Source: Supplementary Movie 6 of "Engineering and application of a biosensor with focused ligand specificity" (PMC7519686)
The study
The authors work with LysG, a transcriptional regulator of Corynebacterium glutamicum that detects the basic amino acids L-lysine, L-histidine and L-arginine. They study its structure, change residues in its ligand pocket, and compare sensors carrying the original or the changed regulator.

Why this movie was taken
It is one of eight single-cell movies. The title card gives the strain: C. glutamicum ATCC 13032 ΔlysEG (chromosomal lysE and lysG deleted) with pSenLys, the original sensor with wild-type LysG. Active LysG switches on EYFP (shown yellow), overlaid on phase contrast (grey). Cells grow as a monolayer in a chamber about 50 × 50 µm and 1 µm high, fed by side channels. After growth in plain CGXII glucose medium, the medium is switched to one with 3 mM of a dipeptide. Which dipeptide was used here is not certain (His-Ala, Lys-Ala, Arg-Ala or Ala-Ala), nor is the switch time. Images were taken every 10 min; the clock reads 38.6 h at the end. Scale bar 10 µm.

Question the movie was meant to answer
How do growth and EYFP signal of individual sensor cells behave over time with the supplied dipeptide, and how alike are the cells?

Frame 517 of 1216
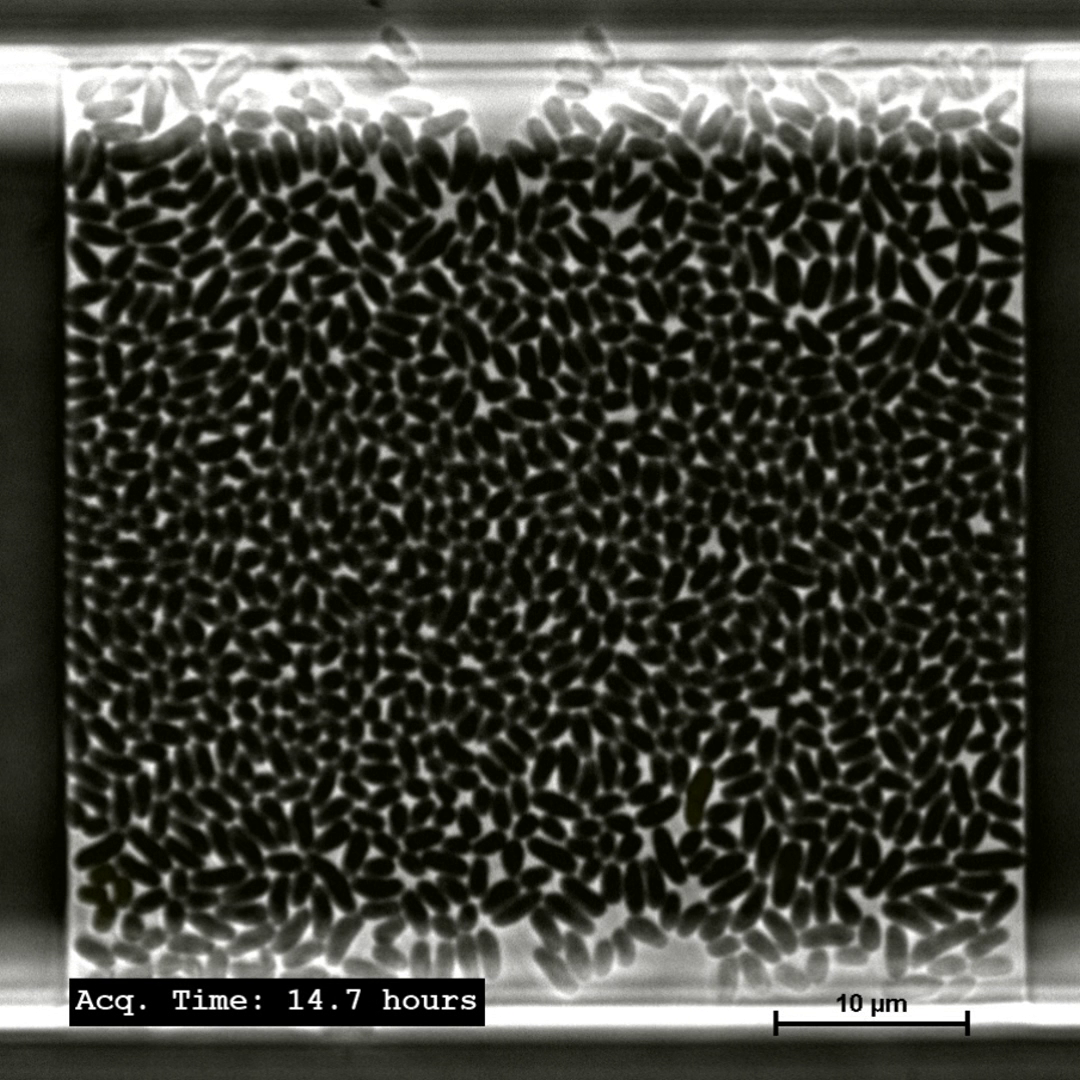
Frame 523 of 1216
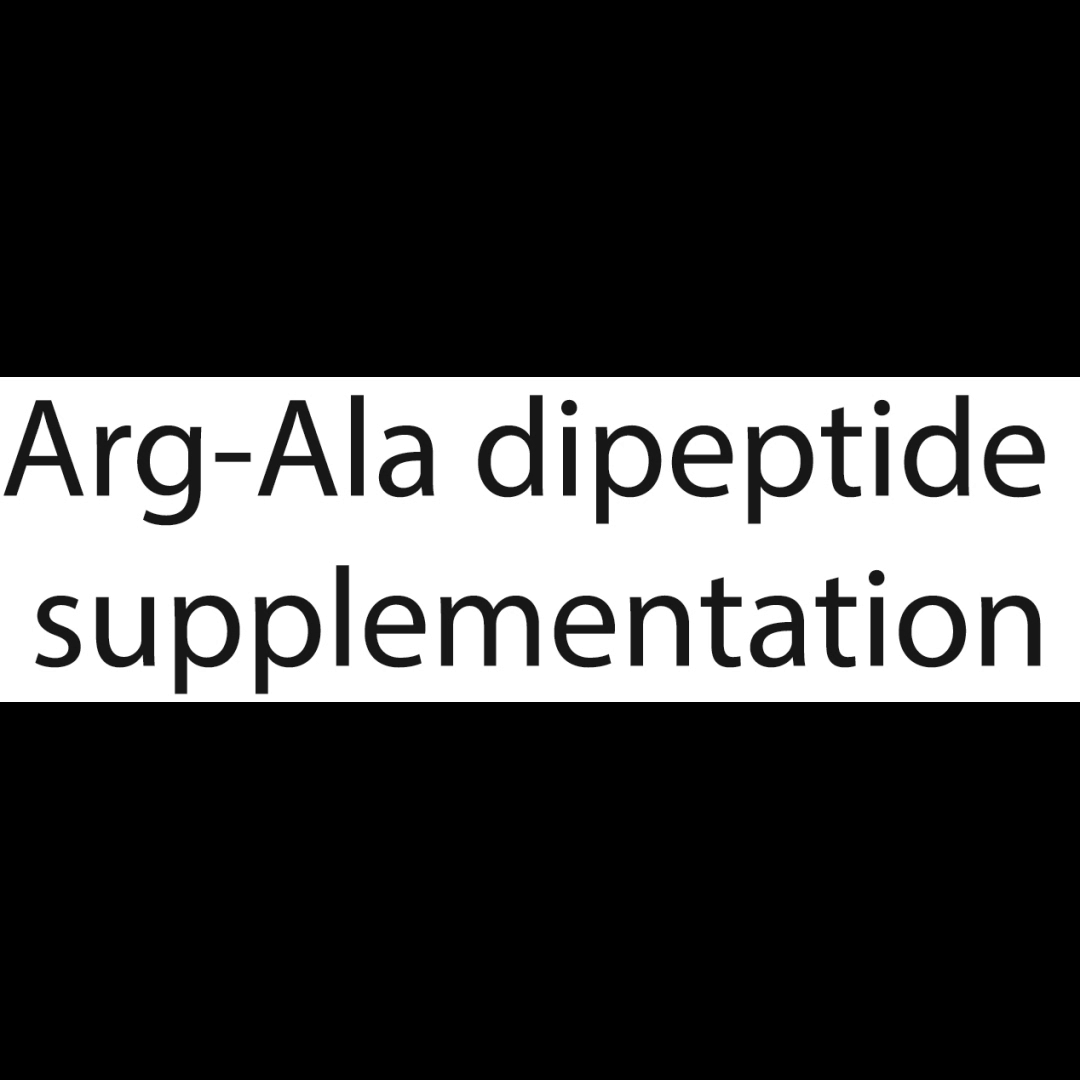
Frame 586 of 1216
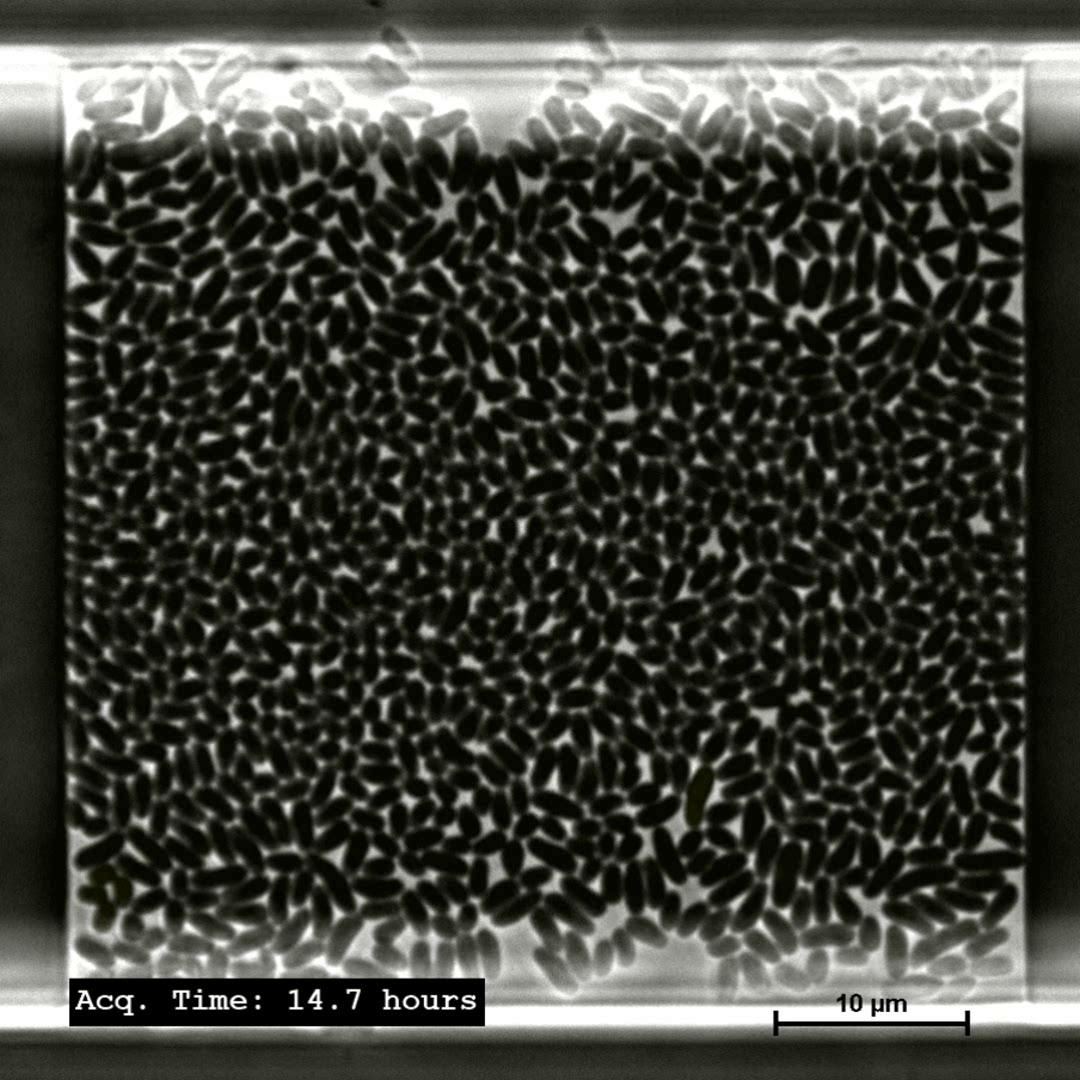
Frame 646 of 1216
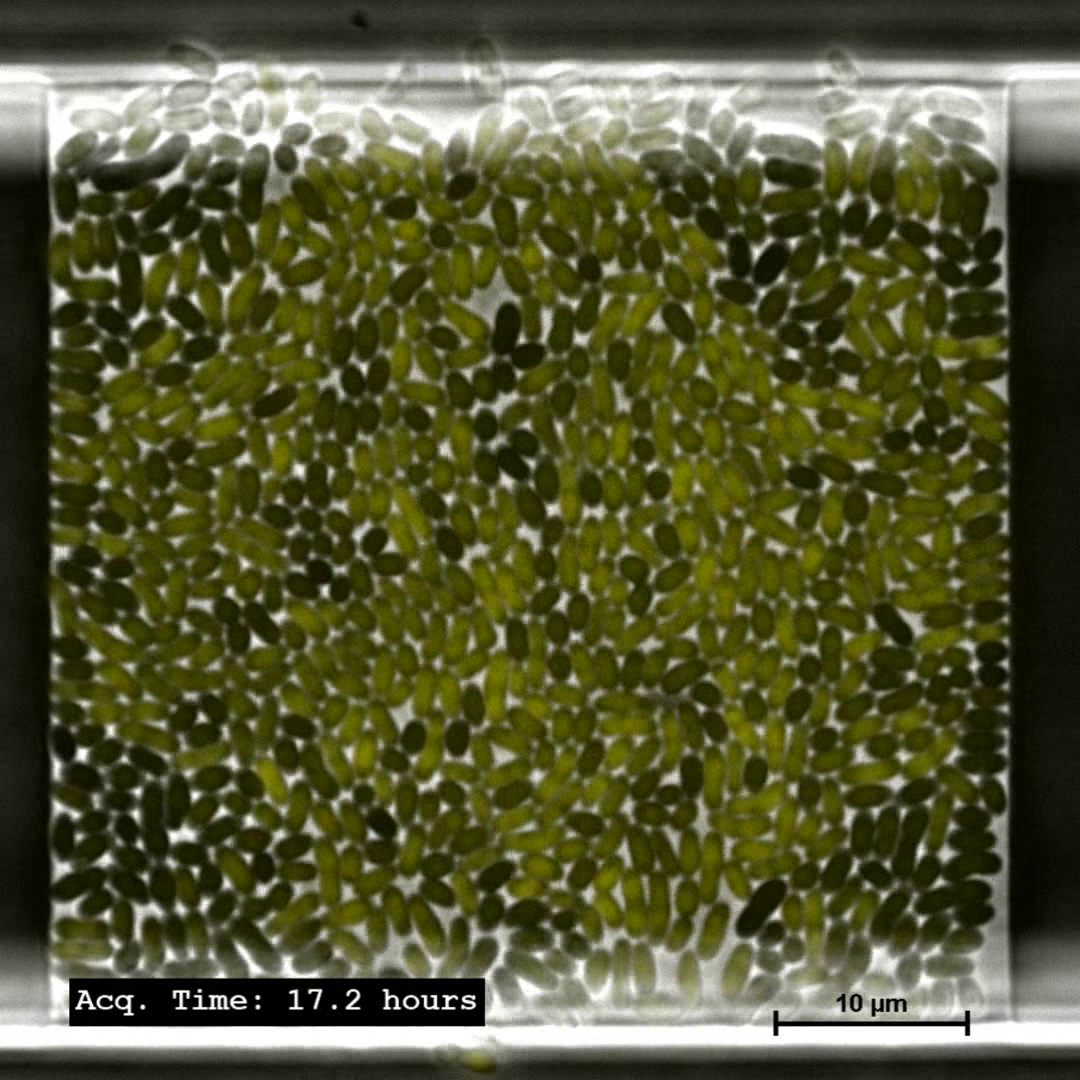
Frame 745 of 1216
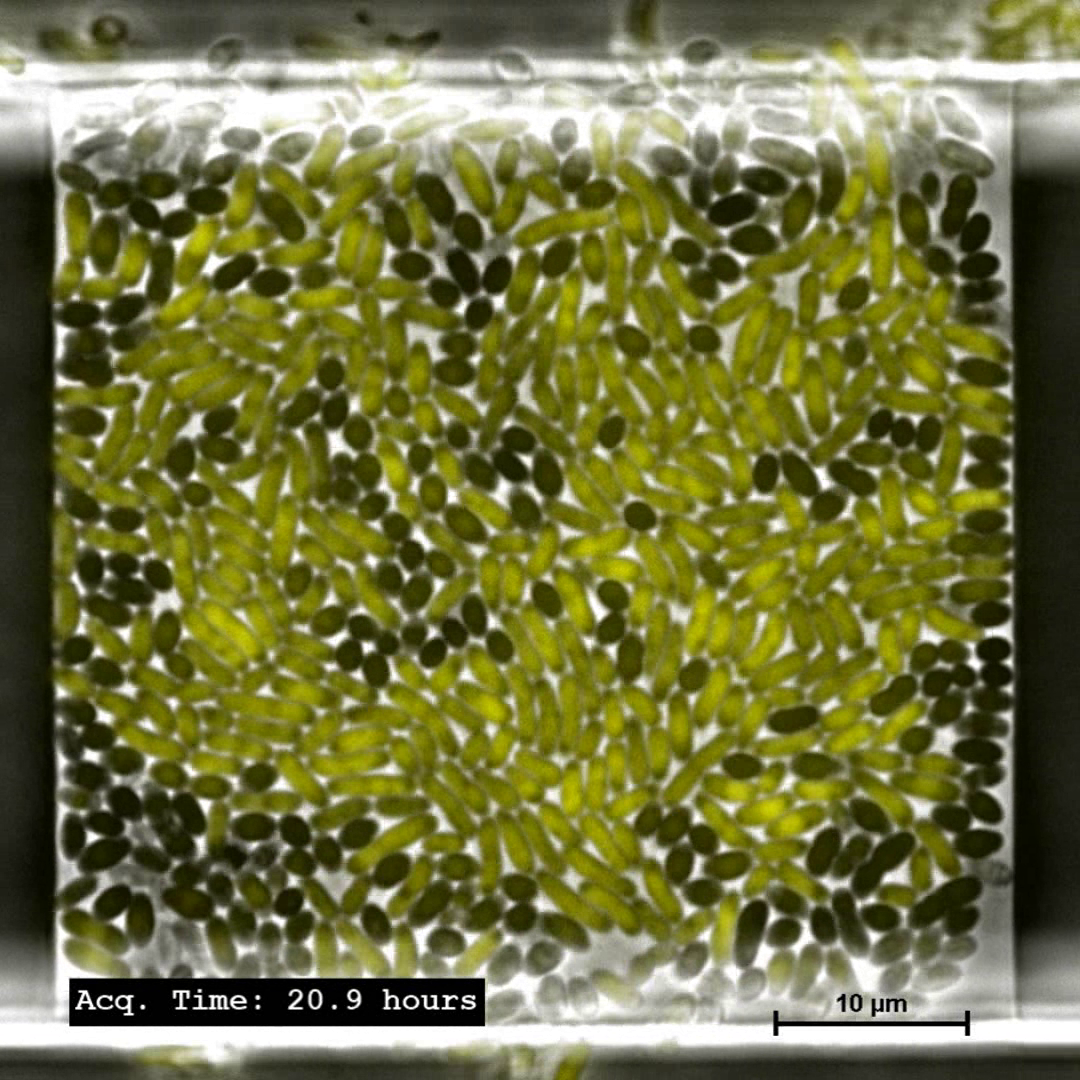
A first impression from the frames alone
The better-fed periphery supplies most of the arrested dim cells, while the nutrient-limited centre supplies most of the growing responders. Seen: before Arg-Ala, cells near the channels are long rods and central cells are short. After the split (frames 646, 660, 695), dim cells are concentrated in the corners, along the side walls and beside the channels, while the central band is mostly bright. A long pre-switch rod at one corner beside a channel stays dim at frames 646-695. Inference: growth state or local dipeptide dose at the switch may bias fate. Fast-growing cells may import and cleave Arg-Ala faster and overload, while slower cells have time to adapt. This differs from lineage alone and from later washout, because the pattern is already present by about 17.2 h. Clonal patches and wall effects remain alternatives.

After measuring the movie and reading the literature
Edge cells more often stay dim; cause untested
In one crowded chamber of sensor bacteria given an arginine dipeptide, 77% of 69 corner cells but only 17% of 366 central cells were dim two hours later, and cells along the channels and side walls were dim about twice as often as central ones; whether better feeding causes this was not tested directly.

What was not tested comes first. Elongation rate before the switch, full lineages and local dipeptide dose were not measured, so the proposed cause, that better-fed cells overload, is neither shown nor excluded.

The pattern itself is seen. Corynebacterium cells lacking the basic-amino-acid exporter LysE were packed in a monolayer and given Arg-Ala. I segmented cells on the phase-only channel. EYFP is at baseline at 15.2 h and rising at 15.6 h. At 17.2 h dim cells are 77% of 69 corner cells, 33% of 212 along the channels, 36% of 124 along the side walls and 17% of 366 in the centre; the order was present at 16.2 h. A shift test keeping clonal patches gives p=0.019. Dim cells become wider and rounder. The bias repeats in 2 of 2 other movies with a dim subpopulation. Under His-Ala dim cells are only 2-4%, though they too favour edges, so a small optical or dilution part is likely. The centre still contains about 62 of the 230 dim cells.

On the cause, evidence is mixed. Cells beside the channels were larger before the switch (608 and 570 versus 446 px), as expected from nutrient gradients modelled for such chambers. Yet side-wall cells, as small as central ones beforehand, were dim about twice as often at 17.2 h, and pre-switch size does not predict fate once position is included. This speaks against growth state as the only cause.

My position reading has contrary results as well. Tracking recovered only 149-300 cells and over-sampled dim ones. Back to 15.2 h, the channel effect on fate at 17.2 h could not be told from zero; the wall effect vanished for fate at 17.9 h in both trackings. The wall pattern therefore rests on post-switch positions, and movement or retention could contribute. When half of a pSenHis chamber emptied at 15.5 h, cells at the gap rim were more often dim (39% of 31), but cells just behind it were not. Dim cells cluster strongly with dim neighbours (0.41 versus 0.12), so lineage or a shared microenvironment matters. The long corner rod is weak evidence, since similar rods occur under His-Ala.

The source paper reports heterogeneous Arg-Ala microcolonies, plots a bimodal histogram in Supplementary Fig. 3, and suggests arginine affects growth. Partial arrest from metabolic overload is known in E. coli. What remains is a spatial bias, from one chamber per condition, with an untested cause.

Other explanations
1. Clonal sectors. FOR: neighbour clustering 0.41 vs 0.12; isolated groups in Movie 2 share a fate by eye; mid-row patchiness. AGAINST: same edge bias in 3 of 3 chambers; patch-preserving shift p=0.019. Complete lineages not tested. Contributes to patches 70%; alone explains the edge bias 20%.
2. Retention and outflow: arrested cells stay in slow corner and wall zones. FOR: edge patches persist while total dim fraction falls from 0.36 (691) to 0.15 (1204); tracked ancestors show little wall effect at 664. AGAINST as sole origin: edge excess within about an hour of the last baseline image. Local flow not measured. Sole cause 15%.
3. Illumination, focus or threshold effect. FOR: both His-Ala movies show the same direction (corners 0.06-0.19, centre 0.00, channel and wall intervals mostly excluding 0); corner signal is 64 vs 73 in His-Ala and 61 vs 75.5 in Lys-Ala early on; dimness at 619 is weakly bimodal. AGAINST: wall-edge His-Ala cells dim in only 0.01-0.05; dim cells differ in shape; bright edge cells mostly within 10-12% of the median. Sole cause 5-10%.
4. EYFP dilution by faster edge growth. FOR: could also give the faint His-Ala trend. AGAINST: His-Ala cells stay nearly uniform; dim cells swell. Growth rates not measured. Sole cause 5%.
5. Wall-specific conditions (gas exchange, adhesion, stress): untested, 15%.

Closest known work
Nearest: the source, PMC7519686 (opened): same heterogeneity, bimodality and arginine-overload suggestion. Left as new: only the spatial bias of dim cells.
PMC5481542 (opened, passages): modelled nutrient gradients in C. glutamicum monolayer chambers, citing earlier simulations in which centre cells grow more slowly. Same chamber type and gradient; no dipeptide or fate split.
PMC4820279 (opened, passages): E. coli on high lactose; metabolic overload arrests some cells while most grow. Same kind of split; not tied to position.
PMC4380930 (search opening only): faster growth raises susceptibility to some ribosome-targeting antibiotics and lowers it for others.
PMC7831100 and PMC8517191 (search openings only): bistable growth under antimicrobials; C. glutamicum pH-pulse responses.

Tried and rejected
First tracking (300 of 720 cells to 592) gave channel -0.69 [-1.31,-0.04] and wall -0.14 [-0.49,0.12] for fate at 664. A shape- and neighbour-constrained version retained fewer cells (149-262) and agrees: wall effect only for fate at 646, none at 664; channel effect in 3 of 4 start-end pairs. An early control box included the right chamber wall and produced false dim columns of 0.2-0.45 in the His-Ala movies; narrower boxes removed them. Own area measured at 646 predicts dimness (0.32 [0.13,0.51]), but this is post-switch swelling, not a predictor. First batch run printed nothing, rerun. Movie 2 gap test ambiguous. Long dark rods dropped as evidence.

